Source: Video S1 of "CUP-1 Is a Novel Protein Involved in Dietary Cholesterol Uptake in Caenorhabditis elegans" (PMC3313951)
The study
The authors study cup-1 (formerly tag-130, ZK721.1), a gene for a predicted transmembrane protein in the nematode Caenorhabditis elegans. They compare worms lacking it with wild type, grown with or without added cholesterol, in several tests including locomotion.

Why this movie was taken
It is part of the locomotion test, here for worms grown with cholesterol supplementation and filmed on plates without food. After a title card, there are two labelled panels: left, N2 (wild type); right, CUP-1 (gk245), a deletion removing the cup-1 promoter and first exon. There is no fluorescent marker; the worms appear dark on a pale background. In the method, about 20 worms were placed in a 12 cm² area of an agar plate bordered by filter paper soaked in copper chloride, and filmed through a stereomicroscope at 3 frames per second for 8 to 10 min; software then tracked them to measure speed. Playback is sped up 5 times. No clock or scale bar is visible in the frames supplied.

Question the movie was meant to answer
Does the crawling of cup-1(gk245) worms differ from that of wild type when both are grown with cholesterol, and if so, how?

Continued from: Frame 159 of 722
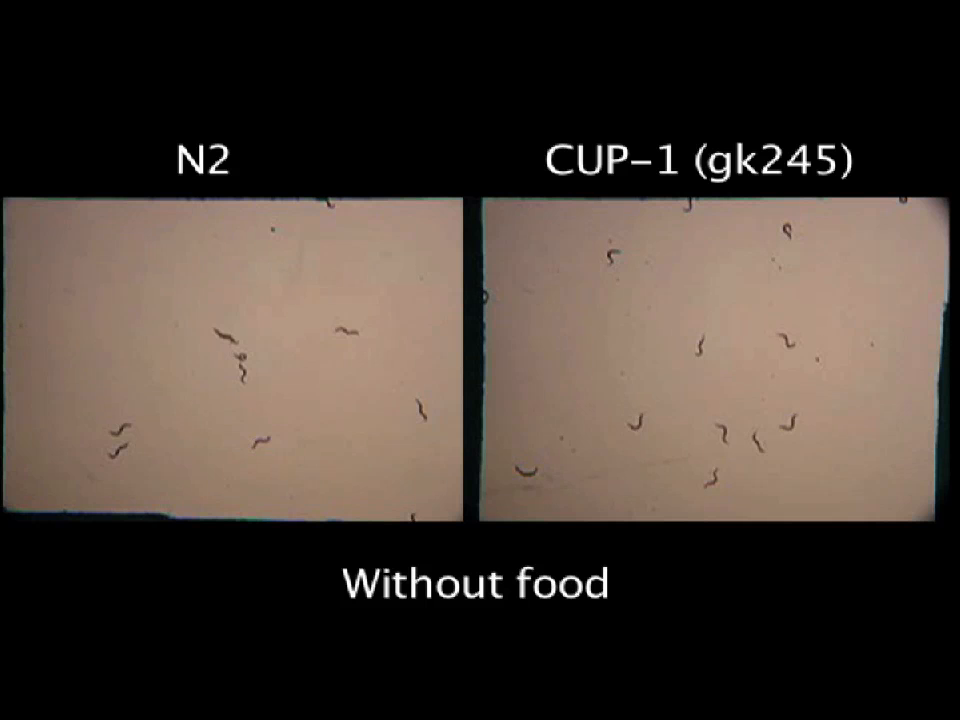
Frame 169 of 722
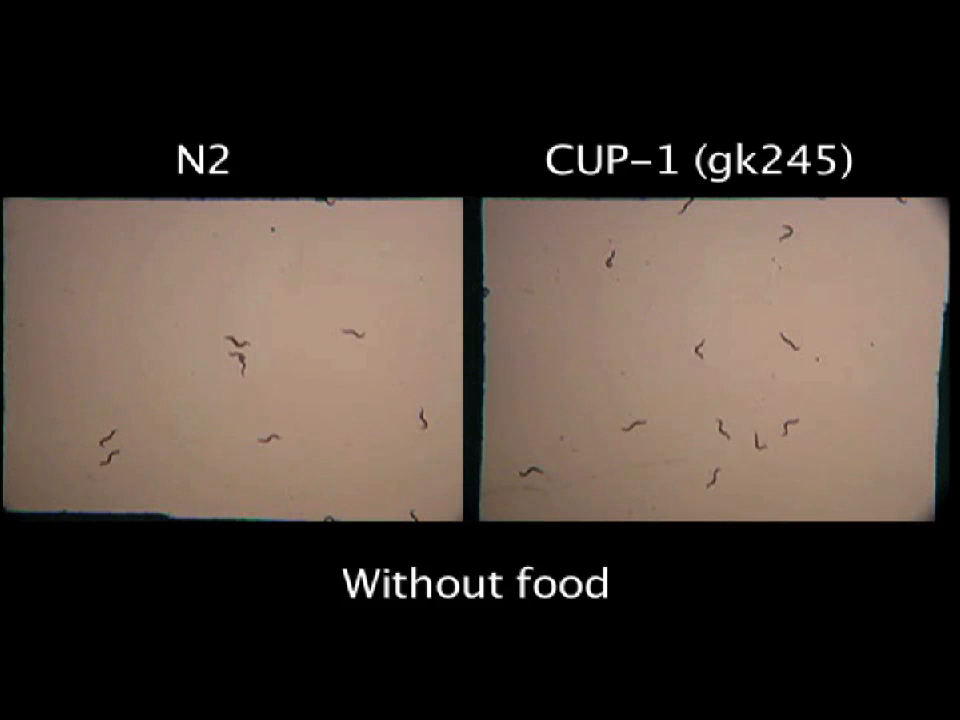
N2 motor circuits are turning body waves into steady travel, while most *cup-1(gk245)* worms bend actively but make less ground. N2 worms away from the cluster slide along their own body axes with their S-shapes kept, several advancing about a third to over half a body length. Most mutants shift much less, yet their postures change: one C-shaped animal becomes S-shaped, another straightens, and a third folds sharply. Their muscles and motor neurons are therefore working, so paralysis is not the cause.

Slower wave propagation, bends that grip the agar poorly, or more time in turns and reversals could each explain this; head and tail cannot be told apart well enough to choose. The near-closed mutant from the last note opens into a curve, which fits a turn or a passing coil rather than a fixed posture. An N2 loop in the touching cluster also opens, so looping is not peculiar to the mutant. This interval is short, so the difference is still provisional.

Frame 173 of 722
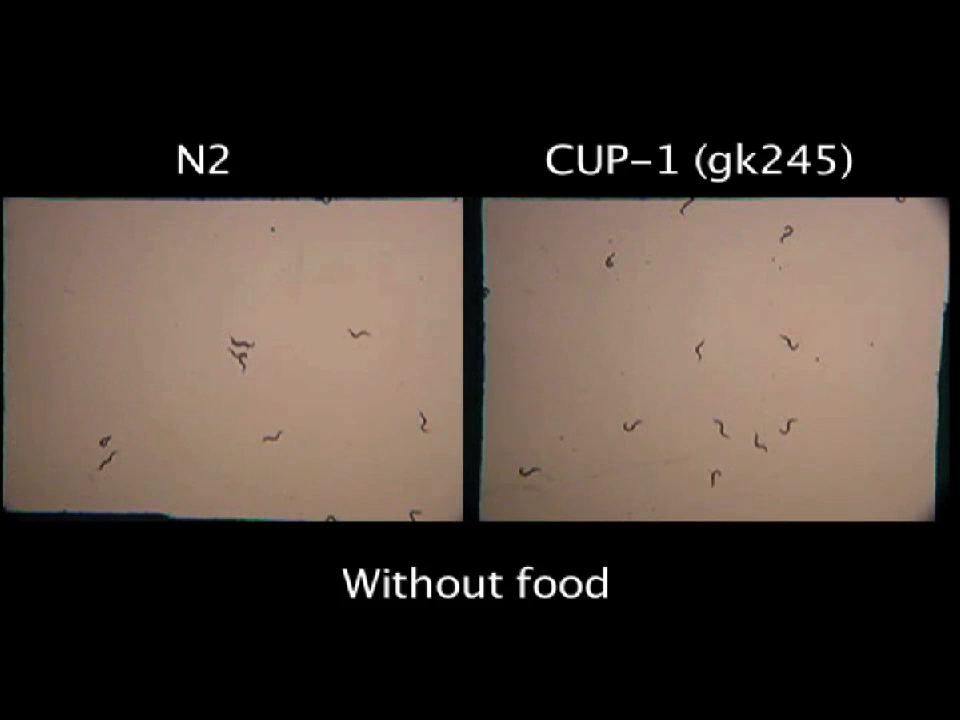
The mutants' motor circuit is passing bends along the body more slowly than N2's, which could account for part of their shortfall in travel. N2 worms in open agar turn humps into troughs, as expected after roughly half a wave, and slide forward about a tenth to a fifth of a body length. Most *cup-1(gk245)* worms keep much of the bend pattern they had and have shifted by a quarter of a wave or less, although the straightened one regains an S and an S-shaped one becomes a hook. None moves more than about a tenth of a length.

Slow wave propagation therefore gains support over brief direction changes, which would not slow the wave itself. Poor grip or uneven bends could still add to it, and so short an interval cannot exclude them.

One N2 worm beside a neighbour folds quickly from an S into a tight loop, probably an omega-type turn of the local search expected soon after food loss. One mutant near the upper edge also stays sharply folded, so tight bends occur in both strains.

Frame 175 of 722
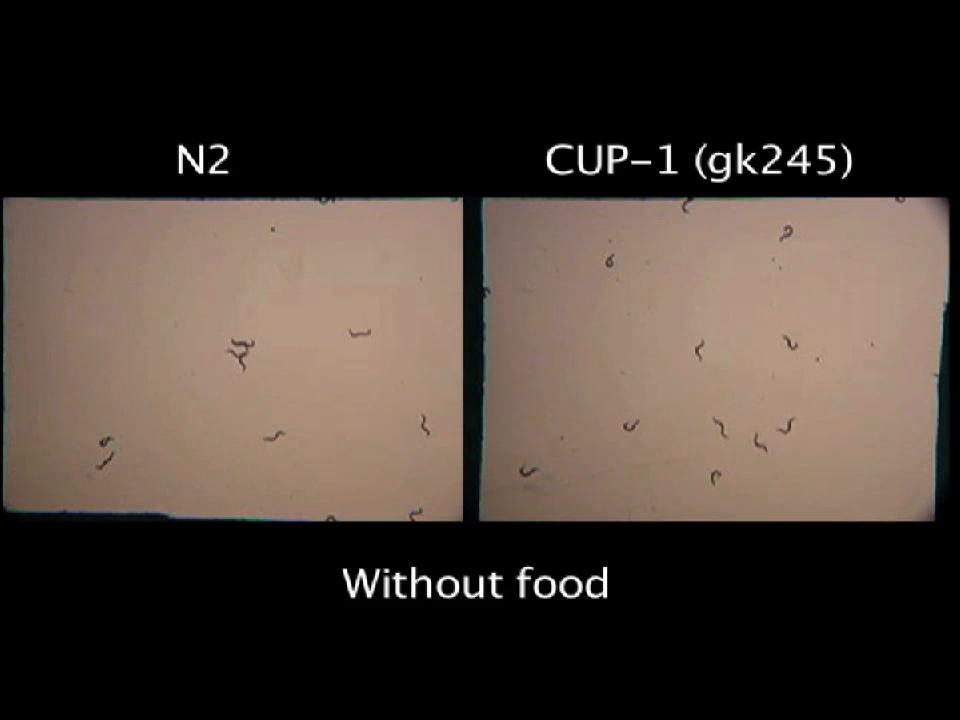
Both strains keep passing bends along the body, and even over this very short interval N2 bends move on further than the mutants'. N2 worms in open agar change shape by about a quarter of a wave, and the isolated one in the upper part of its panel goes from a multi-bend wave to a shallow U. Most *cup-1(gk245)* worms keep nearly the shape they had. Travel is small in both, typically under a tenth of a body length in N2 and at most about 0.04 in the mutants. Changing posture with little travel is thus not in itself abnormal, because a fraction of one wave carries any worm only a short way. Poor grip in the mutants is possible but not shown.

Among the mutants, the lowest hooked animal curls towards a closed C, and its L-shaped neighbour regains an S, so their muscles can both deepen and redistribute bends. The N2 worm that folded into a loop stays looped, with one end now projecting more clearly, probably as it starts to leave the turn. Longer tracks are needed to separate turning from weak propulsion.

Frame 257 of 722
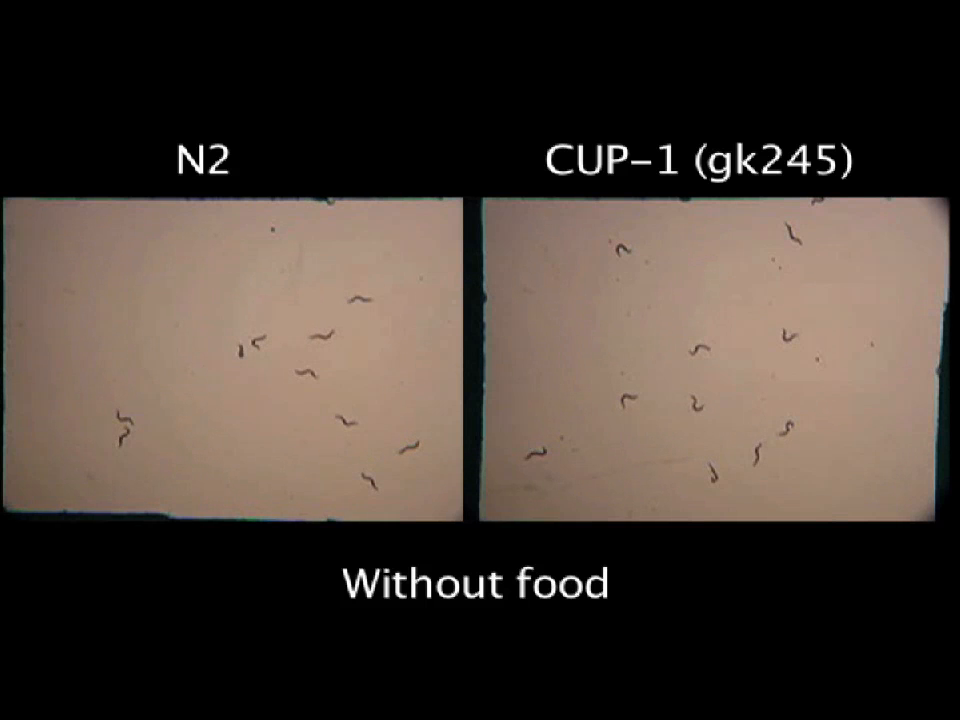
N2 worms have dispersed over this longer interval, while *cup-1(gk245)* worms keep bending but stay near their earlier positions. The touching N2 cluster has broken up, leaving two worms near the old site and others two to three body lengths away. N2 worms that can be followed end one to three body lengths from where they were, after crawling about three lengths of path. Mutants typically end about a third of a length away after crawling little more than half a length; the two most mobile moved just over one. The shortfall is therefore in distance crawled, not only in runs that cancel out.

N2's lower-left pair shows the opposite pattern: each worm runs out, turns and comes back, so they end only about a body length away although they crawled nearly three.

The mutants' motor circuit still drives changing postures, as the small loop near the upper edge opens into an arch and hooked worms regain S-shaped waves. Two mutants, however, held closed loops for some 20 to 40 frames, whereas isolated N2 loops opened within about ten. Turns or coils in the mutant therefore seem to unfold slowly, as the body waves do. One N2 worm at the cluster site curls tightly at the end, probably while turning.

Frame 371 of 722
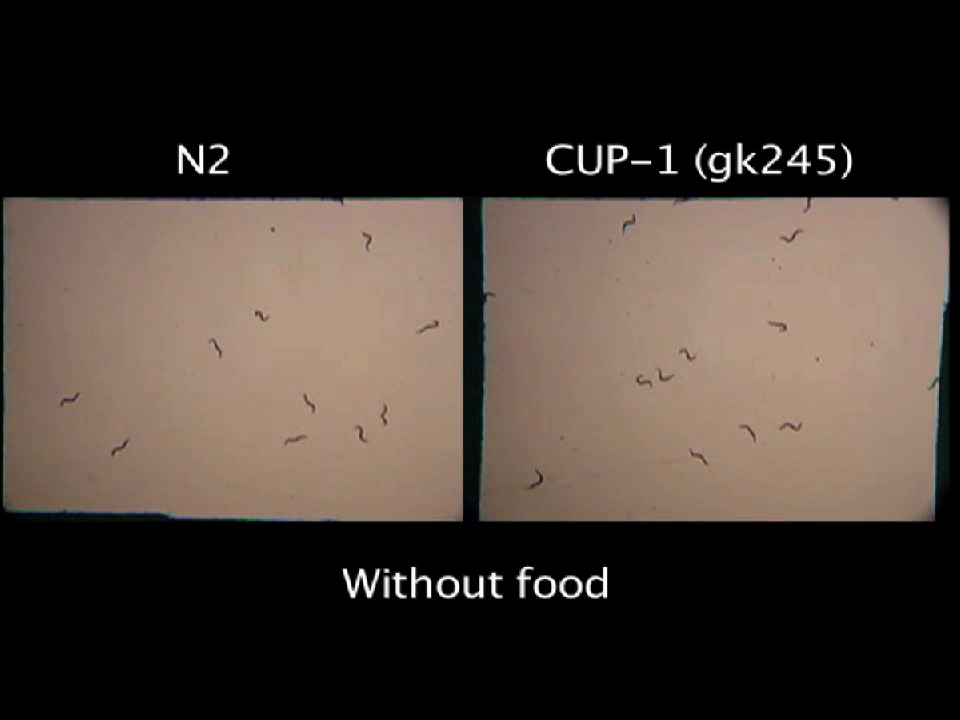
N2 worms keep redistributing across the agar, while *cup-1(gk245)* worms largely hold the same territory, so the gap in travel persists over a second long interval. N2 worms that can be followed end about 2.4 body lengths from their earlier positions, and the lower-left pair has separated. Mutants typically end about 0.9 of a length away, and the most mobile moved about 1.6.

The mutants' muscles still make deep, changing bends: one to the side of the central group goes from an S to a tight hook and back towards a shallower curve, with little travel. That argues against loss of bending strength alone. Their waves visibly take longer than N2's to run along the body, so slow rhythm is a better explanation than direction switching, although each wave may also give less thrust.

An N2 worm in the lower left held a closed loop for some 20 frames and then opened into an S, probably leaving an omega turn. N2 thus still turns sharply off food, yet the group disperses more, so turning alone does not prevent travel. Several mutants stayed looped for 20 to 30 frames.

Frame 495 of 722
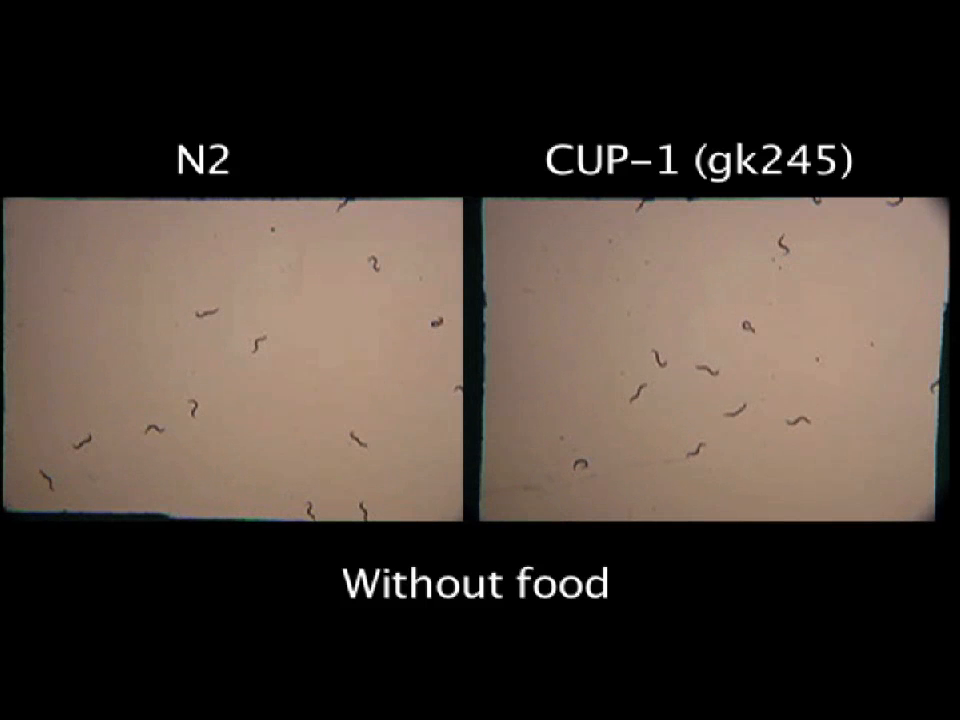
N2 worms keep spreading across the arena, while *cup-1(gk245)* worms still work locally. N2's loose group of four near the lower border has thinned to one, two worms now sit at that border, and more occupy the lower left. Followed N2 worms end about 2.7 body lengths from their earlier positions, against about 0.7 for mutants, so the gap has not narrowed. One mutant near the lower left moved almost two lengths, and one N2 worm that coiled near the right side barely moved, so both groups vary.

Shortly before this frame, N2 worms in open agar still advanced about 0.6 of a body length while most mutants advanced about a quarter. Five of the ten or so mutants in open agar were tightly curled at the same moment; most opened into waves within ten to fifteen frames and one stayed looped. N2 also had one long-lasting loop, a second loop and a tight hook that opened.

Over this interval mutants did not fold more often than N2, but they stayed folded longer. Prolonged turns or coils thus take some of their crawling time, while slow waves probably account for more of the shortfall.

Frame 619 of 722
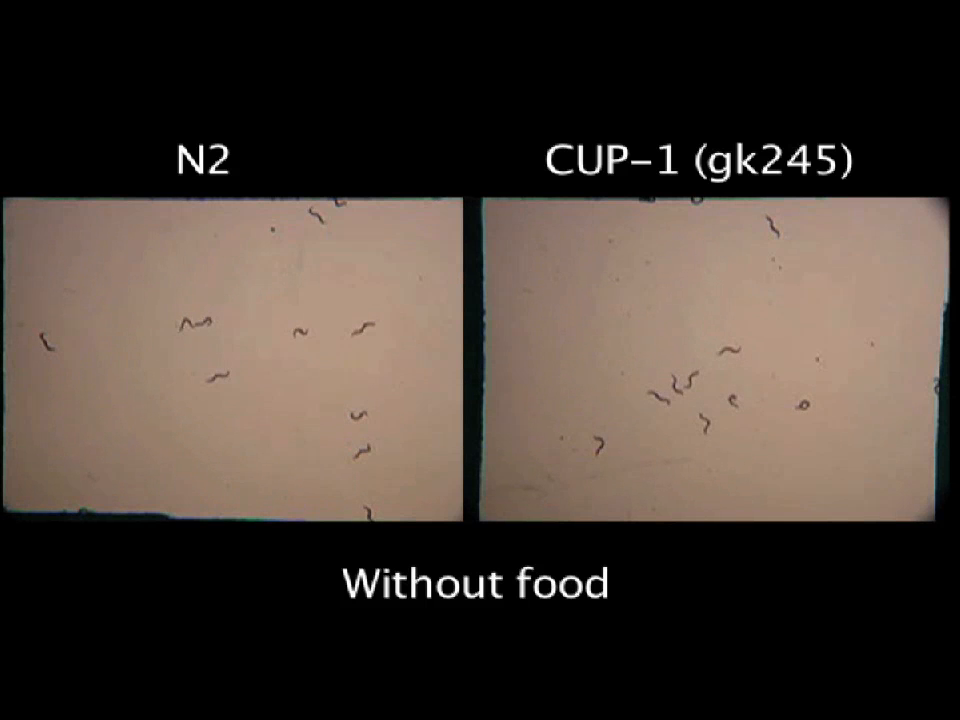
N2 worms keep relocating, while *cup-1(gk245)* worms keep bending within much the same ground. The N2 worms in the lower left have left their sites, and the nearest worm along that side is now about five body lengths from the lowest one. Followed N2 worms end about three lengths away, against about 0.8 for the nine mutants in open agar, none of which moved more than about 1.2. Two mutants at the upper edge are gone, so some may have left view.

Just before this frame, three N2 worms were tightly bent and all partly reopened, one next to a neighbour, while one mutant closed a hook into a loop and another stayed curled. Tight folding is thus as common in N2, and a higher turning rate is unlikely to confine the mutants. Slower propulsion probably matters most, because the mutants also crawl little path, only about 1.3 lengths against about three in N2. Cholesterol supplementation has not equalised the strains here. Three central mutants now sit closer together, possibly by chance.

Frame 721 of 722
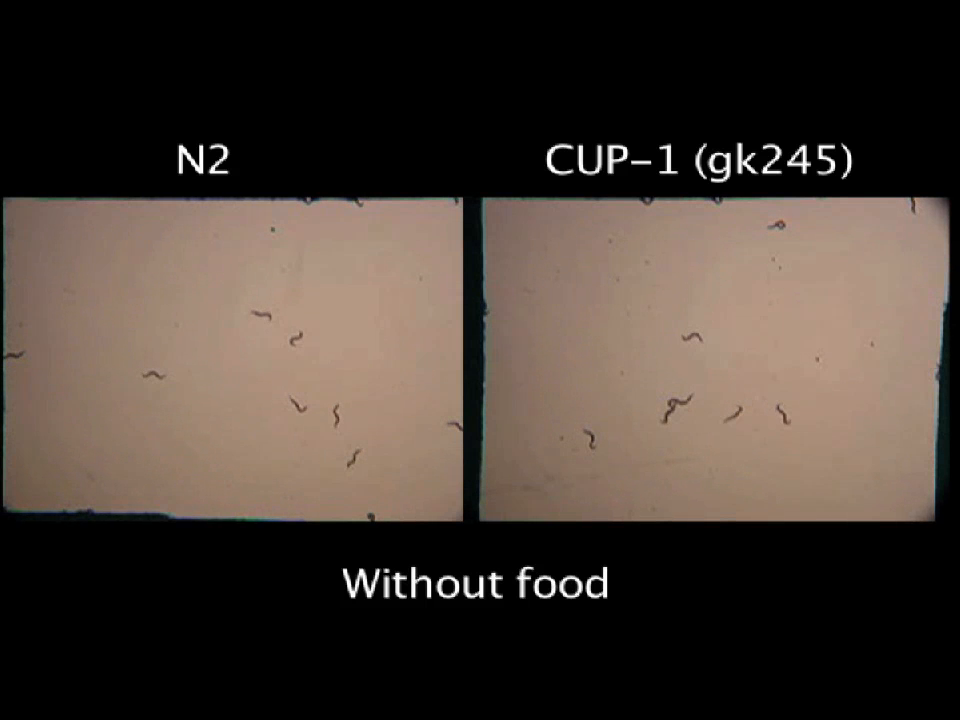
N2 worms keep redistributing to the end, and *cup-1(gk245)* worms still mostly work locally. The N2 pair at upper left has gone, and one N2 worm has crawled almost four body lengths to near the right border. Followed N2 worms in open agar end about 2.4 lengths away, although two stay within one length. Most mutants end within about half to one length; the upper central one moved about 1.5. Another mutant has appeared in the upper right corner, so confinement is not absolute.

The mutant near the upper edge held a closed loop for several tens of frames, then opened into a wave, and is curled again at the end. The lower-left mutant likewise stayed looped or C-shaped before regaining an S. Just before the end, one looped mutant opened into an S while shifting little, and its neighbour uncurled too. The central mutants came into contact early in this interval and still touch, which may hide overlapping worms and slow their travel.

Overall, mutants grown with cholesterol make body waves but crawl more slowly and disperse less than N2, without paralysis. Slow waves, a shorter advance and long-held coils are all visible here; the role of sterol is untested.

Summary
*C. elegans* crawls by passing alternating dorsal and ventral bends along its body. In other work, motor neurons and body-wall muscle make the bends, while command interneurons switch direction. The title card lasts until worms appear at frame 159. If the countdown ticks once per second, the worm sequence covers roughly two minutes of real time at 5×, an estimate only.

Both strains bend from the start, but N2 worms already crawl about three times as fast. Away from the borders N2 averages about 0.034 body lengths per movie frame and *cup-1(gk245)* about 0.011, and this gap hardly changes to the end. By frame 257 an N2 cluster has broken up, and N2 worms then keep relocating, typically two to three body lengths between the later frames compared, against under one for mutants. The kymograph shows crossings of one line in the N2 panel around frames 335–360 and 560–585; tracking suggests the same worm going out, turning and coming back. Contact between central mutants starts around frame 641.

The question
Answered for one group per strain: on bare agar, cholesterol-grown *cup-1(gk245)* worms crawl more slowly than N2 and disperse less. They are not paralysed, and they are no shorter than N2 in the panels, so small size does not explain it if magnification is shared. Two things make up most of the deficit. Mutant waves take about 16 movie frames each, against 8 to 9 in N2, roughly 3.4 and 1.8 seconds if the playback estimate holds. Each wave also carries a mutant only about 0.19 body lengths, against 0.29. Waves change direction about twice as often in mutants, but each strain keeps one dominant direction about 90% of the time, so reversals probably add little. A lower speed from the first frames on argues against a mere delay in leaving local search.

The movie cannot test sterol dependence, because no worms grown without added cholesterol appear. In the companion movie of worms grown on low cholesterol, mutants were again slower, at about 0.6 of N2's speed. The comparison assumes that both panels share playback rate.

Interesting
1. Mutants lose both wave rate and advance per wave. Their bends look slightly deeper, which would shorten the advance, but N2's fast bends may be blurred and look shallower, so confidence is moderate for rate and low for depth. Higher-magnification tracking of single worms could measure depth and slip, and calcium imaging of motor neurons and muscle could locate the slow rhythm.

2. Mutants fold into tight curls about as often as N2 (6 to 7 per 1000 worm-frames) but stay curled about twice as long, so about 10% of mutant observations are curled against 4% in N2. The same slow rhythm could stretch omega turns, or some mutants may coil abnormally. Confidence is moderate. Counting omega turns with head and tail identified would separate these.

3. Central mutants draw together and touch, while the N2 cluster disperses. This could be chance, slow departure after contact, or altered touch or social sensing. Confidence is very low. Repeated arenas, measuring contact duration and gentle-touch responses, with *cup-1* rescue in neurons or muscle, could separate these.

